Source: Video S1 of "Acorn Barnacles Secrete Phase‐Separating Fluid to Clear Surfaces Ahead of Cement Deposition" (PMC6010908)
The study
The authors use confocal microscopy of live, fluorescently labelled acorn barnacles (Amphibalanus amphitrite) on glass-bottomed dishes to follow the chemistry of the basal growth zone through the molting cycle, which typically lasts 1 to 3 days.

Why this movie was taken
It follows one adult (barnacle #1, 6 weeks after metamorphosis), with no other treatment, in artificial seawater containing the probes. Blue: DAPI, nucleic acid (cuticle and ducts also autofluoresce in this channel). Green: Bodipy 493/503, neutral lipid. Orange: Alexa Fluor 647 NHS, described as a primary amide probe and used to show protein. Magenta: Alexa Fluor 555 hydrazide, aldehydes and ketones (reactive carbonyls). Single panel, 100× oil objective, frame 127.28 µm wide, one frame every 15 min over 16 h. No clock or scale bar is visible in the two frames checked. The height above the glass is not stated.

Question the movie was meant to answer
What happens over time in the tissue at the barnacle's basal edge, and to the material on the surface beside it?

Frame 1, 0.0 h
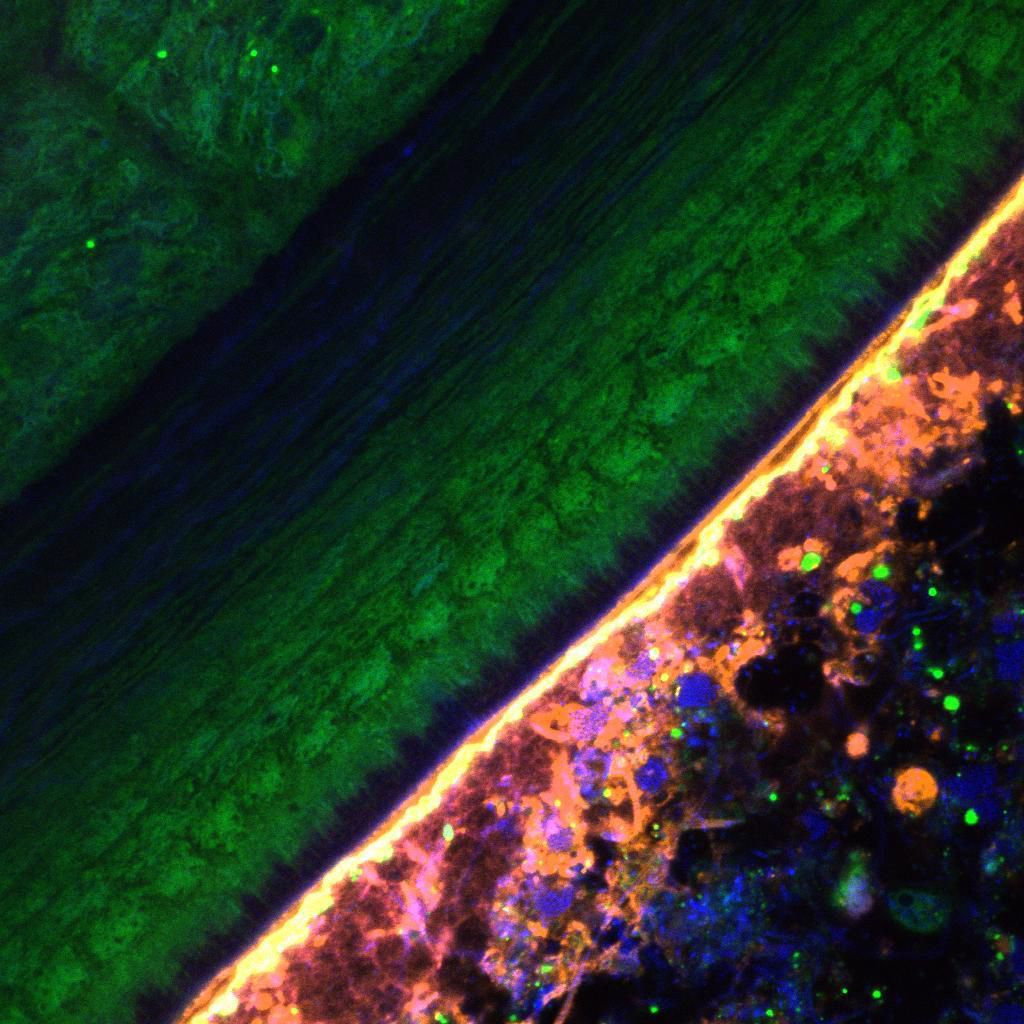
The barnacle enlarges its base at this margin. In barnacles, epithelium beneath the cuticle builds new cuticle during each molt cycle, the margin expands outward, and cement later bonds the newly covered ground. That ground is rarely clean, so the animal must deal with biofilm before adhering. The probes ask whether lipid, protein, reactive carbonyls or nucleic acid change at the edge and on the neighbouring surface over part of a cycle.

For now the margin is a closed, layered boundary. Soft tissue inside carries diffuse Bodipy signal, probably mostly membranes, with only a few discrete lipid droplets deep within. A weakly stained fibrous band, possibly cuticle or connective fibres, divides the tissue, and a finely striated fringe faces the edge, perhaps apical projections or cuticle fibres. Outside it, a thin rim, probably cuticle with adhering material, is rich in protein, carbonyls and lipid, and splits into two strands in places.

NHS and hydrazide signals stop at this rim, so the cuticle probably excludes these probes. Beyond it lies a mixed deposit of proteinaceous clumps, lipid droplets and DAPI-positive bodies, probably microbial cells, shed material and debris. One frame cannot reveal the molt stage or separate biofilm from earlier secretion.

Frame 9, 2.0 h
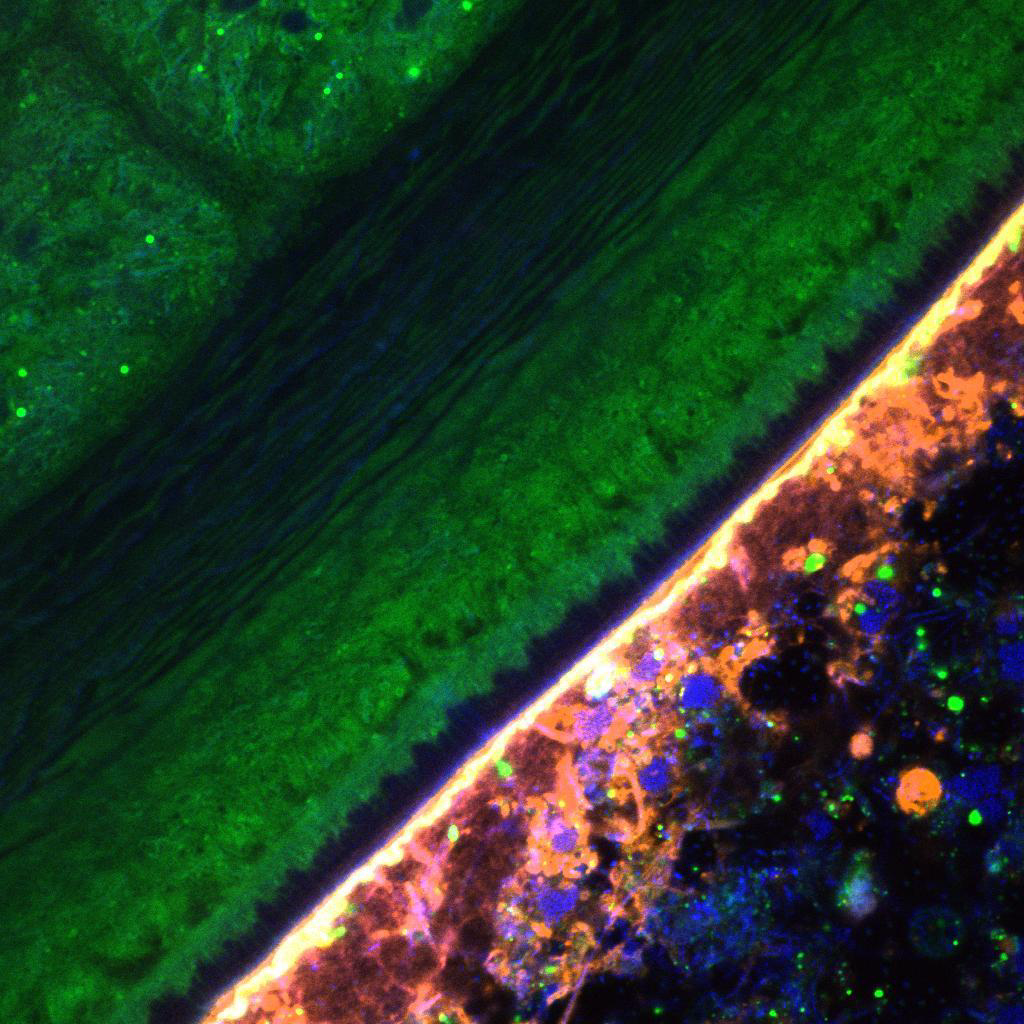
The barnacle is pushing its margin outward. Against the nearly stationary deposit, the inner face of the rim advances roughly 1–2 µm, and the rim's two strands close together, as expected if the soft edge presses flexible cuticle against the material outside. Hydraulic pressure or tissue growth could drive this, but a small tilt or focus change could contribute.

Inside, the poorly stained gap widens and the fringe becomes a distinct toothed band from about 1 h, with dark clefts behind it by 1.8–2 h. The epithelium may be reorganizing its apical face or separating from cuticle as new layers form; neither process is resolved here.

At the rim, a compact spot bright in several probes appears by 0.8 h and persists, with a lipid-rich body nearby later. Both could be secreted or squeezed-up deposit. NHS and hydrazide still stop at the rim, so the barrier holds. More deep lipid droplets are visible, but their number jumps within the first 15 min, suggesting tissue movement through focus rather than synthesis.

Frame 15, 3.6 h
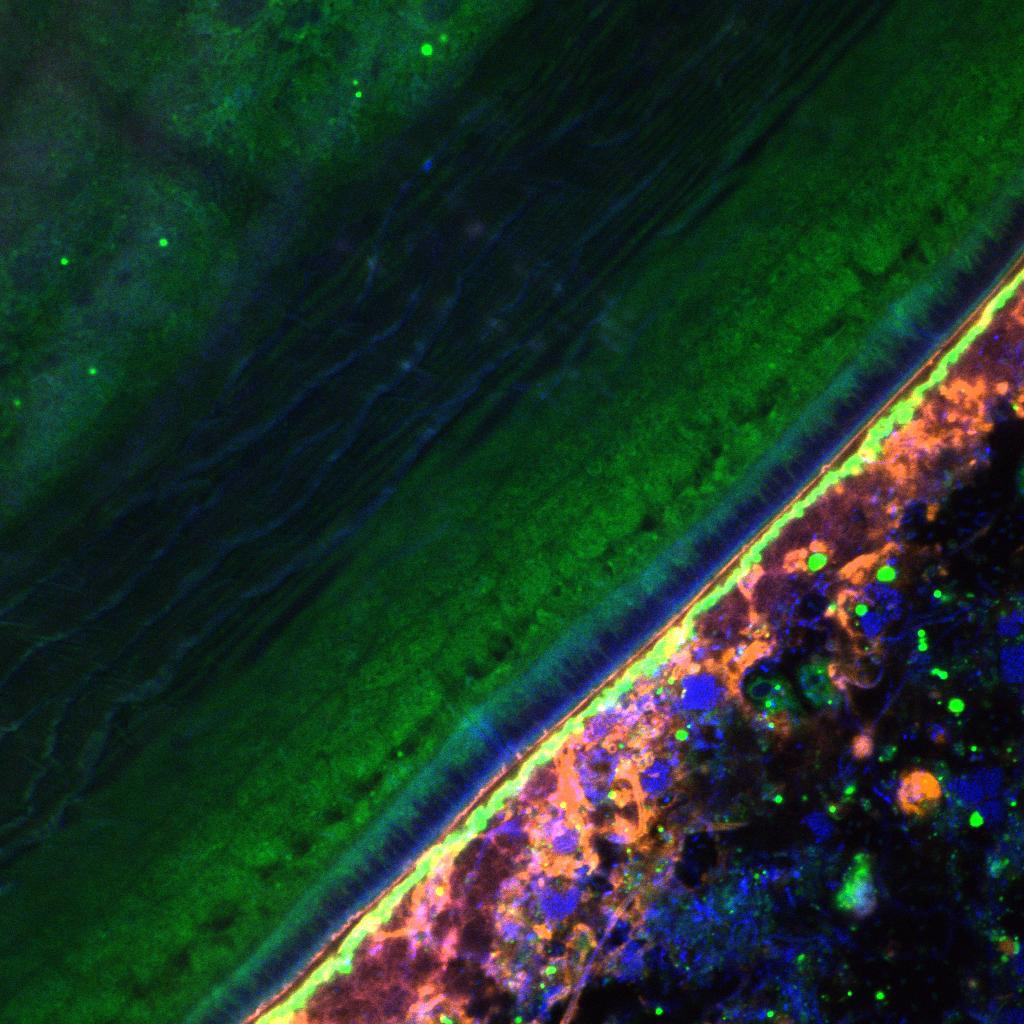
The margin is expanding faster, and a nearly continuous lipid-rich layer now lies along its outer face. The rim advances roughly 3–5 µm against a nearly stationary deposit, more than twice the earlier speed. From about 2.8 h, the mixed rim signal resolves into a thin protein- and carbonyl-bearing strand, probably cuticle, and a scalloped Bodipy-rich band outside it. The scalloping suggests oily material coalescing apart from water. Lipid cannot be seen crossing the cuticle, but droplets farther out barely change, so local secretion is more likely than a general rise in staining; compressed surface lipid could contribute. In cyprid larvae, a lipid-rich layer surrounds the protein core of the adhesive (PMC6969031); an adult film could similarly help displace water and biofilm, which is not yet shown here.

Inside, fine strands span the bluntly stained gap, whose DAPI-channel signal rises, possibly cuticle autofluorescence. The clefts noted earlier enlarge until 2.5 h, then shrink, so they do not indicate steady detachment. Fibres turning wavy may reflect slackening tension, or a different focal level.

The deposit is inhabited: a rounded, vacuolated cell, probably a protist, occupies a previously empty pocket at 2.8–3.0 h, is gone at 3.3 h, and by 3.6 h two such cells sit there.

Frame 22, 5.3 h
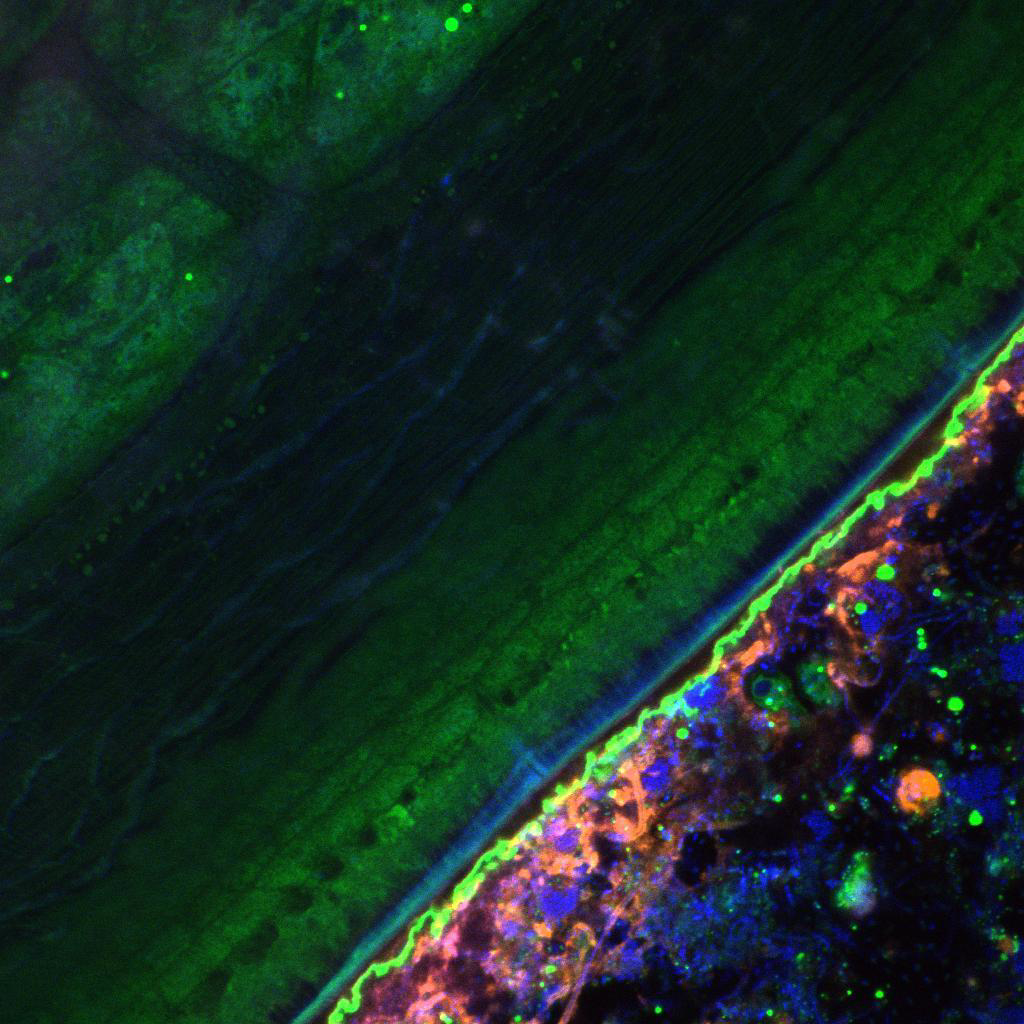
The barnacle continues to expand, and its lipid front is now consuming or covering the deposit rather than just lying against it. The margin advances about 5–6 µm, while untouched droplets farther out stay put. A large surface lipid droplet meets the front at about 4.6 h and is no longer separate by 5.1 h. Protein-rich clumps disappear as the front reaches them, and the near side of a DAPI-positive body is lost. With no growing heap ahead, simple bulldozing seems unlikely; lifting, dispersal or dissolution is possible, but so is overriding out of focus.

Behind the lipid, now thin and wavy, a weakly NHS-stained band separates it from a sharpening DAPI-channel line. That line is probably autofluorescent cuticle, so the strand I earlier called cuticle may instead be its outer layer or a secretion. The toothed gap narrows, perhaps as tissue presses outward. Deeper fibres and tissue also shift outward, but the clearer cell outlines may reflect focus.

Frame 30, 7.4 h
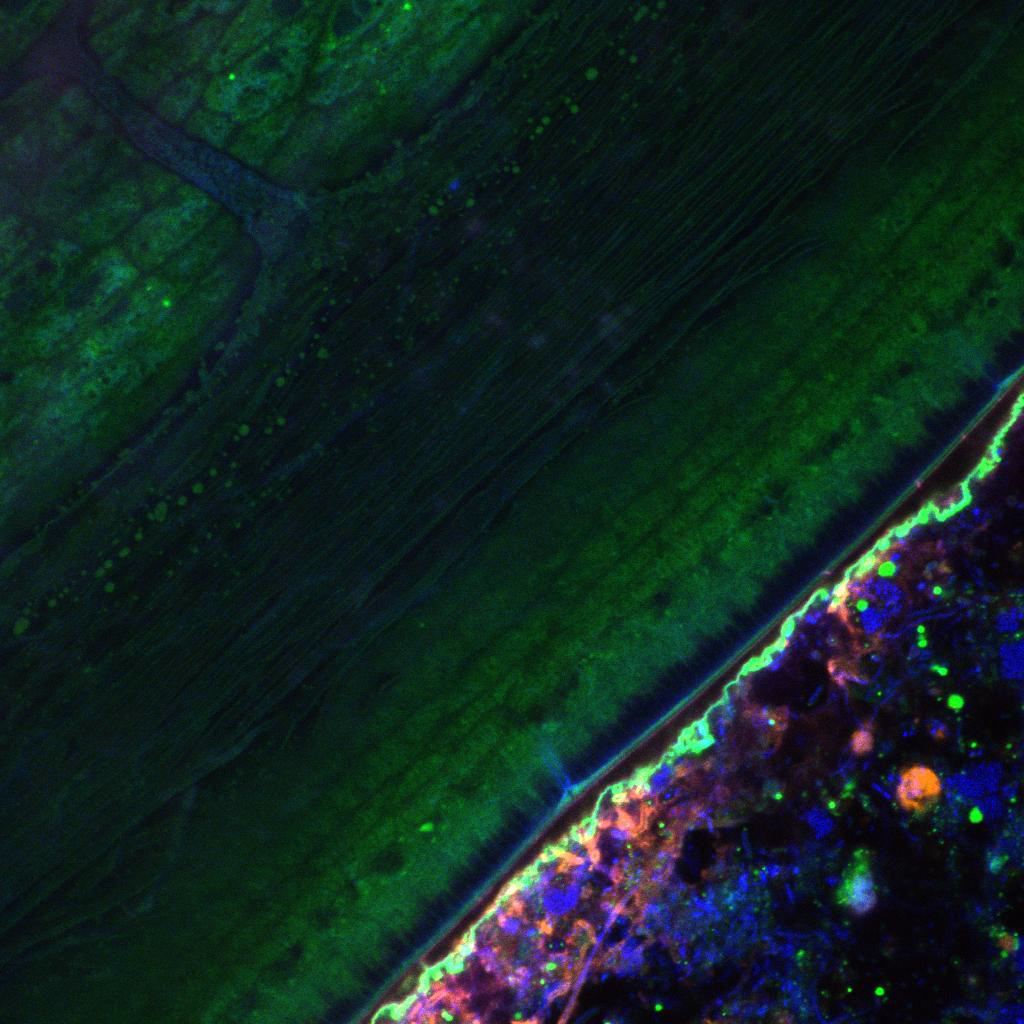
The barnacle is stretching its base across the whole fibrous zone rather than sliding as a unit. The cuticle advances about 5 µm, carrying a DAPI-channel spur (possibly an autofluorescent duct) with it; the deep tissue junction moves 1 µm or less, fibres beside it about 2 µm, mid-zone fibres 3–4 µm and the outermost about 5 µm. The extension therefore builds up within the zone, while the marginal tissue moves nearly as fast as the cuticle. The dark gap behind the cuticle widens again, so its earlier narrowing was not a trend. Inner fibres look straighter, as under tension, although newly visible droplets suggest some focal shift.

The lipid layer is now locally parting from the cuticle. A lipid-rich lump appears at the front by 6.1 h, then opens into a thin, angular outline by 7.1–7.4 h, with a weakly NHS-stained space behind it. Fluid or secretion probably inflates this space and carries the lipid forward; its source is not visible.

More protein clumps vanish at the front, and lipid envelops a DAPI-positive body. The two rounded cells, probably protists, fade at 5.8 h and have left their pocket by 6.3 h, about 5 µm ahead of the front; a similar cell briefly occupies another pocket at 6.3–6.6 h. These pockets were empty before the cells came, so they are not ground the barnacle has cleared, and the traffic may be ordinary roaming.

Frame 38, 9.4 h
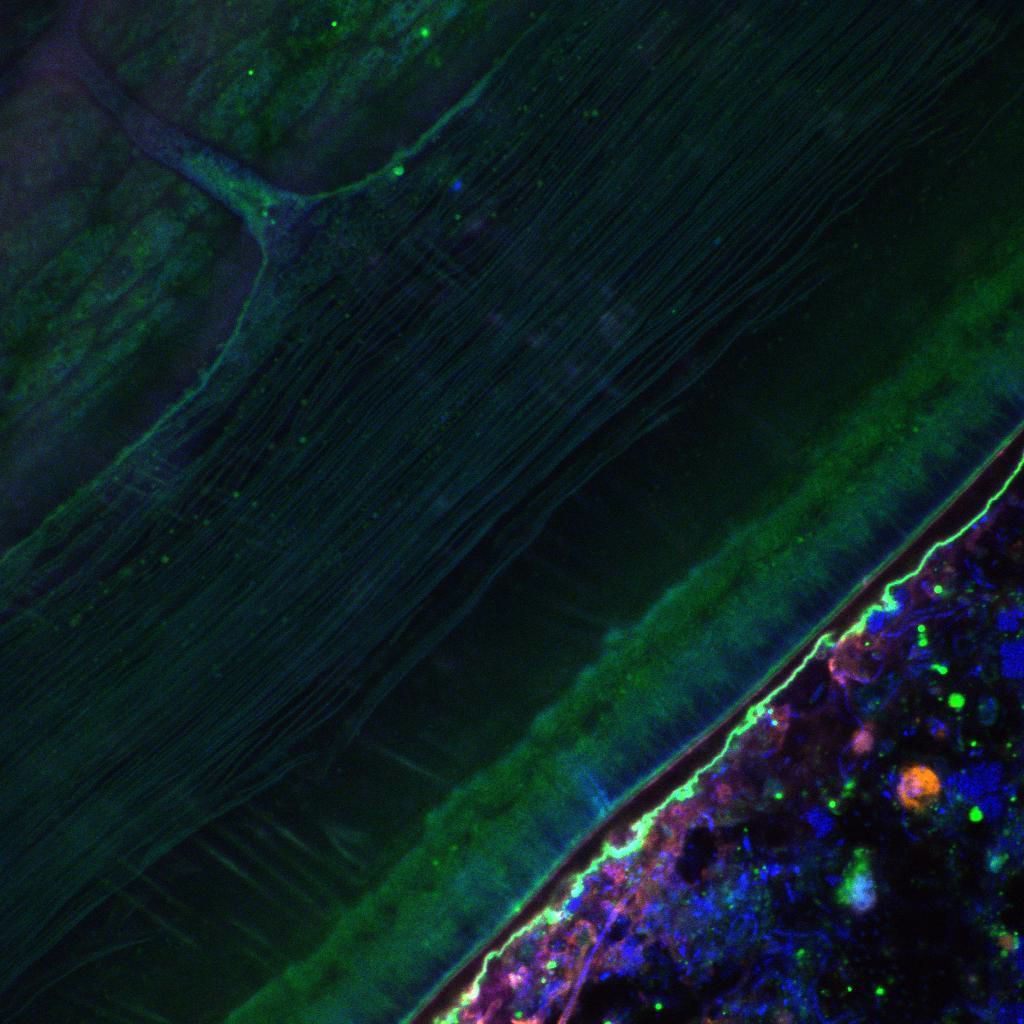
The barnacle's margin is extending while its inner tissue reorganizes abruptly. The cuticle advances about 4–5 µm. The deep tissue junction hardly moves, but fibres travel farther the nearer they lie to the margin, until the outermost keep pace with the cuticle, so the fibrous zone takes up the strain and the marginal tissue is carried along. Within one interval, between 7.9 and 8.1 h, wavy strands give way to taut parallel fibres, and spindle-like ribs perpendicular to the margin cross the zone; the ribs then fade, and a dark gap opens, leaving the marginal tissue as a distinct band with a few strands spanning back. A second recording of this margin at another level shows ribs replacing wavy strands at the same moment, and the surface deposit stays sharp, so this is a real tissue change rather than focus drift. A sheet of cuticle or connective tissue suddenly pulled tight outward would fold this way. The toothed gap beneath the cuticle partly fills again, so it fluctuates.

The lipid front takes in another large droplet between 8.1 and 9.1 h. It also surrounds a protein clump at 8.4 h, whose NHS signal then fades within a flattening lipid loop. This supports envelopment followed by dispersal or overriding. Much of the lipid then thins into a smoother line as its lumps disappear, possibly spreading or being stretched, with the weakly NHS-stained layer still behind it.

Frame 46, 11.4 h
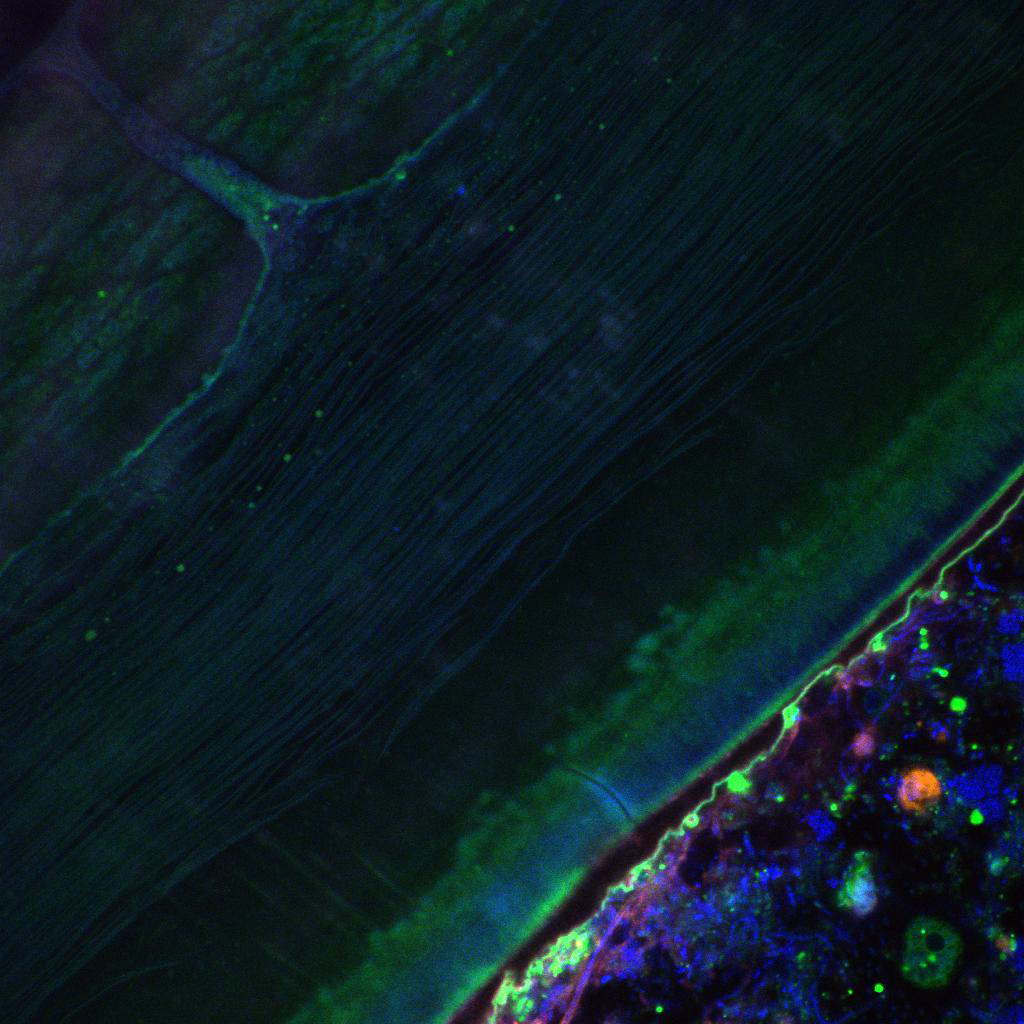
The barnacle is still advancing, now about 3 µm, while its deep tissue junction moves well under 1 µm; displacement again grows steadily across the fibrous zone, and the marginal tissue's inner side moves about 4 µm, slightly more than the front. The lipid front is regaining material after thinning, so the smoother line was a phase, not an endpoint. From 9.9 h a Bodipy-rich band brightens along the cuticle, mainly along one stretch, behind the poorly stained space, peaking near 10.7 h. A foamy lipid mass is present at the adjoining front by 10.9 h, and discrete beads appear elsewhere by 11.2 h, without matching droplets there beforehand. This order favours local delivery, although transfer across the cuticle is unseen and merging surface lipid could contribute.

The DAPI-channel spur resolves into a curved, dark-cored tube ending at the cuticle, strengthening the duct interpretation; no discharge is visible. Around it the toothed fringe smooths out, while rounded lobes bulge from the marginal tissue's inner face, perhaps cells changing shape or a different tissue level.

More protein- and carbonyl-rich material fades where the front arrives. Farther out, a rounded, vacuolated body, probably a protist, comes into view, so this neighbourhood is still inhabited.

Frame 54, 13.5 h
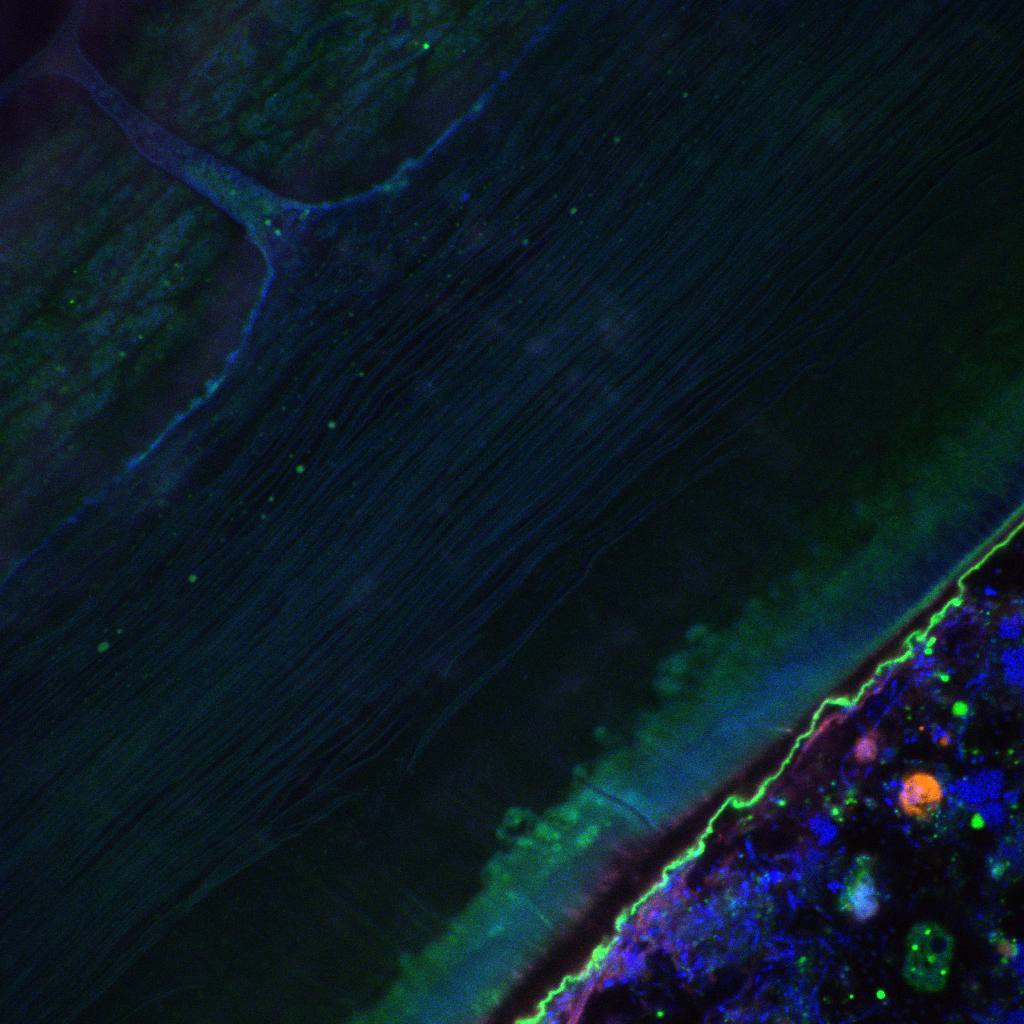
The barnacle is turning the lipid gathered at its margin into a more continuous film while advancing about 2–3 µm. The foamy mass thins and a large bead hollows into a ring at 12.2 h, opens into a loop by 12.4 h, then flattens into a bright, wavy line by 13.5 h. Droplets therefore seem to fuse and spread rather than simply accumulate. Meanwhile the Bodipy band along the cuticle fades, mostly by 12.4 h; its lipid may feed the front, but transfer is unseen.

Behind the film, the weakly stained space broadens along part of the margin. From 12.4 h, faint NHS and hydrazide signals blur into the tissue edge near the duct, so the sharp probe boundary noted earlier no longer holds everywhere. Protein secretion, a more permeable cuticle or an oblique view through it could explain this.

Rounded lobes and granular bodies become clearer inside, possibly secretory cells, though changing tissue depth is likely too. Outside, the front overtakes a carbonyl-rich fibre while distant deposit stays put.

